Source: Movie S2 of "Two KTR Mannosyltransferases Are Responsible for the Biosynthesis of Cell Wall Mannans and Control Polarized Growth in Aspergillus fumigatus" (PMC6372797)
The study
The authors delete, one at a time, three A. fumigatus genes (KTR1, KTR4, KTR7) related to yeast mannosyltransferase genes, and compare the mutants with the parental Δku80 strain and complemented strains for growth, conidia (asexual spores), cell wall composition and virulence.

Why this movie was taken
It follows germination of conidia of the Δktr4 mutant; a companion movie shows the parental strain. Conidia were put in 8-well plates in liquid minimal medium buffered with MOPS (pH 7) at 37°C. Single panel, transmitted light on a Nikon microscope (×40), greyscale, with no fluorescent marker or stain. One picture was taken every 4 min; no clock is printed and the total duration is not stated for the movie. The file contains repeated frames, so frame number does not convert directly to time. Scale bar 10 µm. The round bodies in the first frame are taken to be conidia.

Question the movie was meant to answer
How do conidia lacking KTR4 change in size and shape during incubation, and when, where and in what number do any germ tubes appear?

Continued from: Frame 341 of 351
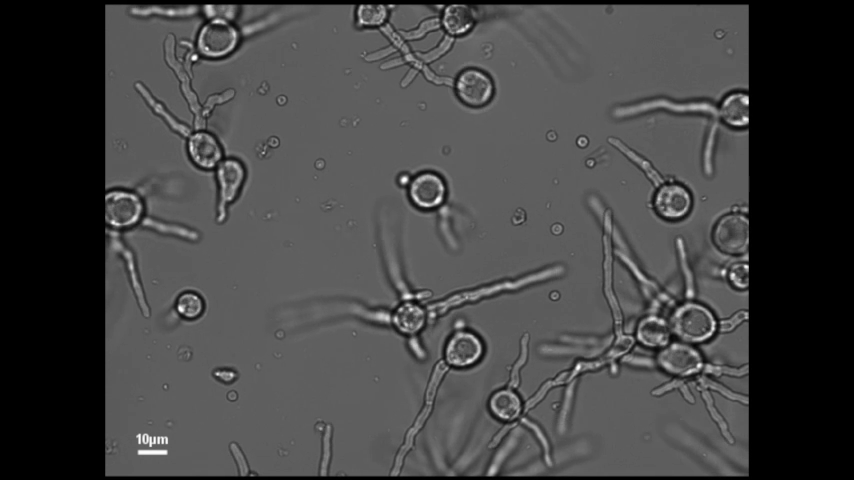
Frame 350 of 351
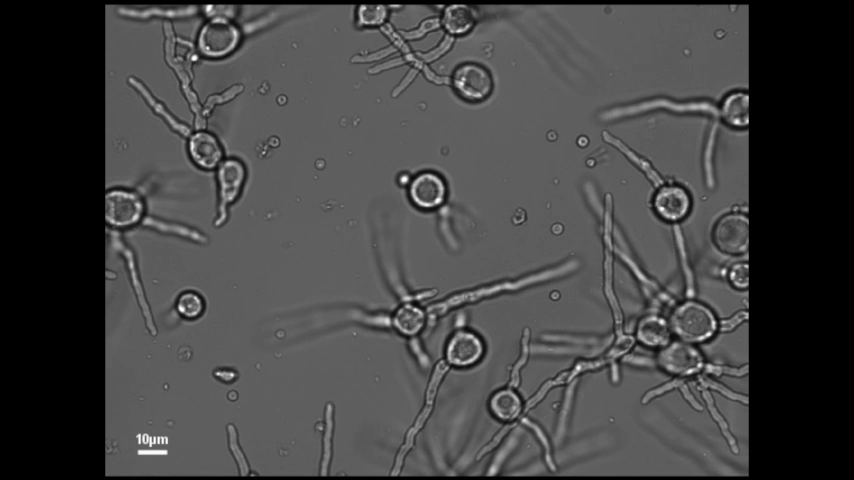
The Δktr4 germlings are still extending nearly all their poles, and two doubtful sites now prove real. The lower single conidium's bulge lengthens by about 4 µm into a clear projection, a second pole opposite its long tube. The suspected bump between the trio main tube's two branches elongates about 4 µm, confirming a side branch.

The three-tubed conidium's right arm gains about 5 µm and its fourth projection about 4 µm, while the trio's basal branch adds about 5 µm. About 22 min has passed, so these tips grow at roughly 11–14 µm/h, with vesicle delivery and wall synthesis probably sustained. The right trio member's tube reaches the conidium above it late in the interval, without visible fusion.

The upper-central conidium moves a further 2 µm or so, sideways and partly back toward the contacting tube, so pushing alone cannot explain it; adhesion to a shifting tube may contribute. It remains round. The small conidia stay unchanged, so germination remains incomplete, and no further cell loses contrast suddenly.

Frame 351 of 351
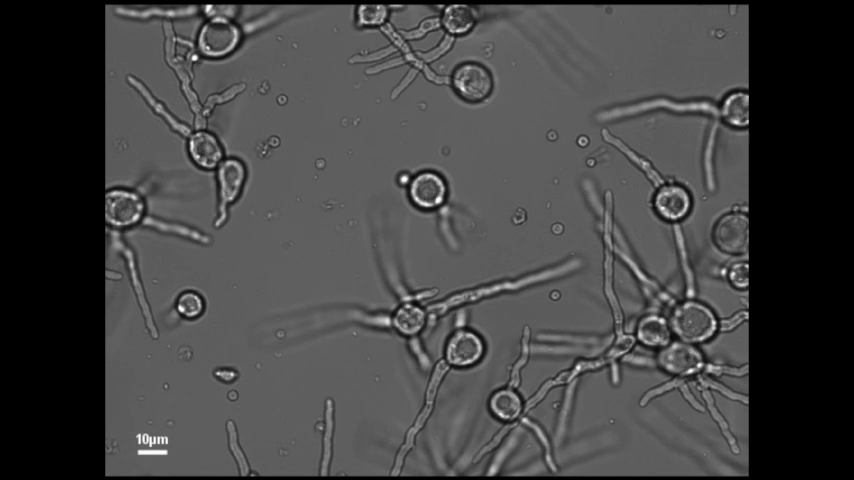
The Δktr4 germlings end the movie still growing at their tips, with older and younger poles advancing together. The three-tubed conidium's right arm, the trio's basal branch and main tip, both upper right-edge tubes and a left-edge tube each gain about 1 µm, while the trio's newest side branch barely changes. These two images differ and are one 4 min step apart, implying roughly 15 µm/h, with wide error on so small a gain but in line with the preceding intervals. About 14 h of imaging has passed.

Vesicle delivery and wall synthesis probably still keep pace with turgor at these tips. No new pole appears and no cell bursts in this step. The upper-central conidium stays round and now hardly moves, the right-edge conidium remains pale and without growth, and the small conidia are unchanged. Without KTR4, conidia can thus swell, polarise and branch, but unevenly, and the swollen wall is not safe in every cell. In the companion movie the parental conidia stay smaller and their tips run faster.

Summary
*A. fumigatus* Δktr4 conidia must balance turgor against wall loosening and synthesis, first over the whole surface (swelling), then at polarity sites fed by secretory vesicles (tip growth). Three of every five frames are new pictures, so at 4 min each the movie spans about 14 h. Conidia start round, about 4 µm across, and hardly change by frame 45 (1.8 h). Swelling shows by frame 90 (3.6 h) and is strong by 135 (5.4 h). Germ tubes first appear in the trio from frame 141 (5.6 h). By 225–245 (9–9.8 h) one conidium has three growing tubes; later others add poles and tubes branch. Between frames 285 and 286 (11.4 h) the most swollen conidium abruptly loses contrast and never grows again, probably lysis. Tips elsewhere advance near 15 µm/h to the end.

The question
Responding conidia swell from about 4 to 10–17 µm at the dark rim, mostly staying round, before or while polarising. Germ tubes begin at frame 141, keep starting until about 291–301, and often face away from touching neighbours at first. Later sites arise opposite older tubes, beside them, or along them. By frame 351 about 18 of 20 enlarged conidia bear at least one outgrowth, some out of focus; about half have two or more, with five on the three-tubed cell. Some ten small conidia remain unchanged.

The parental movie, assuming the same picture interval, shows conidia starting nearer 3 µm, polarising at about 6.5–7 µm from frames 211–252 (8.4–10 h), mostly with one to three tubes, and late tips running at 24–70 µm/h. Excess swelling and slow extension therefore look mutant-specific. Onset is more scattered in Δktr4 rather than simply late; few cells were seen, and the delay before imaging is unknown.

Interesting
1. The conidium keeps swelling after germinating: the right trio member widens from about 9 µm (180) to 16 µm (278) while its tube grows, and the largest cell fails suddenly (285–286). The lateral wall may stay extensible, until it gives way; mutants lacking this gene are known to be sensitive to wall-binding dyes (PMC9769593). The swelling and the sudden change are clear, lysis is the likely reading, the cause is a guess. A viability dye, labelling of new wall and osmotic support would test it.

2. Old and new poles grow together, as on the three-tubed conidium (278–351). Two or three tubes per conidium are normal for the Δku80 strain after 16 h (PMC7825634), so multipolarity alone is not the defect; simultaneous emergence and up to five poles on one large body are more striking. Large cells may supply several tips, or competition between sites may be weak. Imaging tagged Cdc42 and vesicles, with nuclear counts against cell size, in mutant, parent and complemented strains would help.

3. Non-germinators form two classes: small inert conidia, and large round cells such as the upper-central one, whose interior keeps rearranging. Four of about 13 parental conidia also stay small, so the first class is not specific to the mutant; the second appears only here. Small cells may be dormant or dead, large ones blocked in polarisation. Viability dyes, longer imaging and an actin marker could separate them.

